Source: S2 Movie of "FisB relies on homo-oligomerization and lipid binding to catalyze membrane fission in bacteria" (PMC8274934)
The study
During sporulation of Bacillus subtilis, a larger mother cell engulfs a smaller forespore, and a last membrane fission step releases the forespore into the mother cell. FisB is a mother-cell transmembrane protein needed for that step. The authors study where FisB goes in the cell, how many copies gather, how it moves and what it binds, using live imaging, mutants, purified protein and modelling.

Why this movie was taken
It is one of the time-lapse recordings used to track FisB spots and measure their mobility (mean-squared displacement). It is cropped from a larger field to show a single cell of strain BAM003 (fisB deletion complemented with mGFP-FisB at native level), about 3 h after nutrient downshift. Wide-field fluorescence, focal plane at mid-cell, one image per second. Single grey panel: bright signal is taken to be mGFP-FisB; no separate membrane channel is evident. A companion movie shows a cell at 2.5 h, focused on the bottom surface. Scale bar 1 µm; no printed clock.

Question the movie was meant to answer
At this stage of sporulation, where in the cell is the FisB signal, and how does it behave from second to second?

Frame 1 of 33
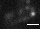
A sporulating *Bacillus subtilis* mother cell is wrapping its membrane around the smaller forespore, much as a phagocyte engulfs prey. The advancing membrane edge normally converges near the forespore pole, leaving a narrow neck that must be cut to free the forespore inside the mother cell. FisB, made in the mother cell and anchored there by a transmembrane segment, is needed for that cut. Here mGFP-FisB replaces the native protein at native level, and one image per second tests whether FisB assemblies roam the membrane or stay put.

At about 3 h, FisB is already unevenly distributed: one intense spot stands out at one end of the faintly outlined cell, far brighter than anything else. The spot is about as small as the microscope can resolve, so it probably holds many FisB copies packed together, though its true size is hidden. Weaker patches flank a darker interior roughly 1 µm across, as expected for dimmer FisB clusters in membrane around a forespore, and a diffuse haze lies toward the other end, perhaps mother-cell FisB out of focus or autofluorescence. The bright spot is therefore probably at the engulfment pole, where fission would occur, but without a membrane marker neither that position nor completion of fission can be confirmed. A single frame cannot show mobility.

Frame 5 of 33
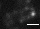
The large FisB assembly stays put while the fainter FisB around it rearranges. Over four seconds, the intense spot remains at the same end of the cell, ending within about 0.02 µm of where it began and with no trend in brightness. A single membrane protein diffusing freely in a bacterium would typically cover several tenths of a micrometre in that time, so these copies are probably held together and trapped. Self-association or a favourable membrane shape, such as a narrow neck, could do this, as could a fixed partner; these frames cannot separate them.

The dim FisB behaves in more than one way. On one flank, a patch about 0.7 µm from the assembly stays within roughly 0.1 µm and is recognisable in every frame, so it is probably a small cluster that moves little. On the opposite flank, a diffuse streak resolves into two small spots by the end. In the far part of the mother cell, haze condenses into a compact patch for about three seconds, then weakens as it spreads, perhaps a mobile cluster leaving the focal plane. These patches stand several times above the noise, but one image per second is too slow to link the quicker ones. There is no visible sign of any of them feeding the bright spot.

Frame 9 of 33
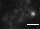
The large FisB assembly remains trapped at the same end of the cell, now for eight seconds, without measurable displacement. Its outline shifts from frame to frame, but that is only noise on a spot too small to resolve. Its brightness flickers by a few per cent without a trend, so there is no sign of net FisB recruitment or loss on this timescale.

The dim FisB in the surrounding membrane behaves differently. Patches on the flanks nearest the assembly fade by the end, including the one that had held its place about 0.7 µm away, but the assembly does not brighten in return, so capture is not supported; diffusion out of focus is likelier, with bleaching a rival. Farther along that flank, a faint patch shifts about 0.25 µm away from the assembly over the last two seconds, probably a small cluster wandering in the membrane. On the opposite flank, a patch about 1.1 µm from the assembly persists through all four seconds, staying within roughly 0.1 µm while blurring at the end. Dim FisB therefore seems to include slow and faster clusters.

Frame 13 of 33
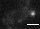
The large FisB assembly is still trapped at twelve seconds, wandering only a few hundredths of a micrometre around the same point, close to what noise can produce. Its brightness is unchanged, so the number of copies held there seems steady. Size alone should slow a cluster: in *B. subtilis*, mobile membrane proteins diffuse more slowly as their number of membrane helices rises, and many molecules belong to a nearly immobile population thought to sit in larger assemblies (PMC6120080). An additional trap, such as a narrow neck, is therefore plausible but not required by these frames, and attachment to another structure would look the same here.

The fainter FisB along the flanks keeps rearranging. The small spot that had been moving along one flank fades within about two seconds, while the patch on the opposite flank disperses at ten seconds, then returns as a compact spot within about 0.1 µm of its old place. It could be one cluster leaving and re-entering focus, or different clusters visiting the same site. None is seen merging with the large assembly.

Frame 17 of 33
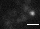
The large FisB assembly stays confined at the outer end of the cell through sixteen seconds, shifting only about 0.05 µm over this interval. That shift is partly inward and partly sideways, and slow drift of the cell could produce it. Its peak rises slightly at thirteen and fourteen seconds and then returns to its earlier level, so there is no lasting gain or loss of FisB.

The dim FisB on the flanks becomes easier to recognise. About 0.7 µm from the assembly, diffuse signal on the near flank gathers into a compact patch for about two seconds, then spreads again, at the site where a patch sat in the first seconds. On the opposite flank, the returning patch remains visible in every frame, moving only about 0.1 to 0.15 µm toward the mother cell, much of which matches the shift of the assembly. A second faint patch appears nearer the assembly at the end. Persistence over four seconds makes a slow cluster much likelier than noise. The new patch is not seen travelling or joining the assembly, so delivery there remains undemonstrated.

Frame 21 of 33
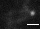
The large FisB assembly is still confined at twenty seconds, displaced by only about 0.01 µm over this interval, so the inward shift noted earlier has not continued. The assembly dims by about a tenth between sixteen and seventeen seconds and stays there, while its width hardly changes. Gradual bleaching alone would not give so abrupt a start; the rest of the cell dims somewhat too, so a small change in focus or illumination may contribute. FisB could also be leaving, but the surrounding membrane shows no matching gain, and nothing suggests that the assembly is dispersing.

The dim FisB on the two flanks behaves differently. On the flank nearer the assembly, the patch lingers at the same site, condenses into a compact spot at nineteen seconds, then spreads a second later, partly toward the assembly. On the opposite flank, a patch gathers at eighteen seconds and then fades into a weak streak. Both are too strong at their peaks to be noise, so small clusters entering and leaving the focal plane, or gathering briefly and dispersing, are likelier. Neither patch is seen joining the assembly.

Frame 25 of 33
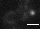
The large FisB assembly is still trapped at twenty-four seconds, ending about 0.03 µm from where it was four seconds earlier, mostly sideways across the cell. Its brief changes of outline, including a notch at the end, are within noise for a spot this small, so they are not evidence of splitting. Beneath its flicker, it dims by a further few per cent. The dim FisB in the rest of the cell declines too, which favours bleaching or defocus over FisB leaving this one site.

The dim FisB signal is again redistributed. The patch on the flank near the assembly is compact at twenty-one seconds, then disperses, while diffuse signal becomes more noticeable inward of the assembly and toward the opposite flank, where the long-lived patch is gone by the end. Small clusters passing above or below mid-cell could produce this, but no path connects the two patches. Toward the far end, the haze forms a faint, incomplete arc over the last two seconds, perhaps FisB in the mother-cell membrane, though autofluorescence or noise could look the same.

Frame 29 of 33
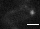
The large FisB assembly remains trapped at twenty-eight seconds, ending about 0.03 µm from its position four seconds earlier. Since about eight seconds these small steps have mostly pointed the same way, chiefly sideways across the cell, and now add up to nearly 0.13 µm. Slow drift or turning of the whole cell would do this without any escape from the trap. The assembly is again about a tenth dimmer and now roughly a quarter below its starting brightness, more than its flicker; the rest of the cell has lost a similar share, so bleaching or defocus is likelier than release of FisB.

The dim FisB signal changes more. The diffuse patch just inward of the assembly fades within about two seconds without the assembly brightening, which again gives no support for capture. On the near flank, broad signal gives way to a compact spot about 0.7 µm from the assembly in the last second, close to where a patch has gathered before, so a cluster revisiting or re-entering focus at that site is plausible. The arc toward the far end does not persist; instead, a faint line follows one side of the mother cell for the last two seconds. This could be sparse FisB in the mother-cell membrane, but autofluorescence remains possible.

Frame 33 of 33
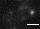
The large FisB assembly is still trapped at the end of the recording. It finishes about 0.01 µm from where it was four seconds earlier, and after 32 seconds it has neither left its end of the cell nor visibly split. Its brightness holds over these last seconds at about three quarters of its starting level, in step with the fading of the whole cell, so no selective loss of FisB is evident. Stable retention at the probable engulfment pole would keep FisB ready for fission, although no fission is visible here and what holds it remains unresolved.

Dim FisB signal remains along the near flank, so the compact spot there was not pure noise. A second spot on that flank sharpens about 1 µm from the assembly at thirty-one seconds, then spreads, and a faint patch returns on the opposite flank for the last two to three seconds. Farther into the mother cell, part of the faint line gives way to a compact patch that stays within roughly 0.1 µm for about three seconds, more like a slow FisB cluster than autofluorescence, which should not appear so suddenly. No dim patch is seen reaching the assembly; growth by single molecules or very dim clusters would not have been detected.

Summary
During engulfment, the mother-cell membrane wraps around the forespore until, in general, only a narrow neck remains to be cut. FisB, anchored in the mother-cell membrane, is needed for that cut. Here, mGFP-FisB is already concentrated at 0 s in one diffraction-limited assembly at one end of the cell, probably the engulfment pole. It stays there for all 32 s, never visibly splitting or merging with another spot.

Small shifts, mostly after 8 s, add up to about 0.13 µm, chiefly sideways across the cell with only about 0.05 µm inward. The outline of the cell moves sideways by a similar amount, so most of this is probably drift. The assembly keeps its brightness for 16 s, then falls by about a quarter by the end, while the dim signal elsewhere falls by a similar share; bleaching or defocus is therefore likelier than loss of FisB from this site. Dim FisB patches along the probable forespore flanks and in the mother cell appear, fade and recur within seconds, but none is seen reaching the assembly. Self-association, neck geometry or a fixed partner could trap FisB; this movie does not separate them. Fission is not visible.

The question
The movie answers this partly. The bright FisB signal is clearly one assembly at a cell end, present in frames 1, 9, 17, 25 and 33. It is nearly immobile: its typical step in one second is about 0.015 µm, close to what localization noise would give. Taking all motion as diffusion, short steps give an apparent coefficient of about 5×10⁻⁵ µm²/s and the net shift about 10⁻⁴ µm²/s; both are crude single-track upper estimates that include drift and noise. The dim FisB is clearly above noise and its pattern is similar from one second to the next, but that resemblance is mostly lost after four to six seconds. Some patches hold their place for several seconds and one shifts about 0.25 µm in two seconds (frames 7 to 9), so dim FisB is far more mobile as a population, though one image per second in a single plane rarely allows tracking. Without a membrane marker, neither the engulfment pole nor the stage of fission is confirmed, and one cell cannot establish typical behaviour.

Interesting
1. The assembly's small shifts accumulate in one direction between frames 9 and 33. The cell outline moves the same way, so drift or turning of the cell probably explains most of it; I am fairly sure of the shift and moderately sure of this cause. A small inward creep with a remodelling neck is not excluded. Fixed beads and a membrane dye would test this.

2. The assembly holds its brightness until frame 17, then dims in parallel with the rest of the cell. I am fairly sure of the dimming; bleaching or a small focus change is the likeliest cause, and slow release of FisB is not excluded. Varying exposure and z-stacks would separate these, and photobleaching recovery would show whether the trapped copies exchange.

3. Dim patches recur at the same flank sites, one about 0.7 µm and another about 1.1 to 1.2 µm from the assembly, without visible capture. They are real signal, but whether each is one slow cluster crossing the focal plane, or different clusters held briefly at a favourable site, is uncertain; faint light from neighbouring cells also reaches the near flank. Faster or surface-focused imaging, with a no-GFP control, would test this. Photoactivating flank FisB would show whether it ever joins the assembly.

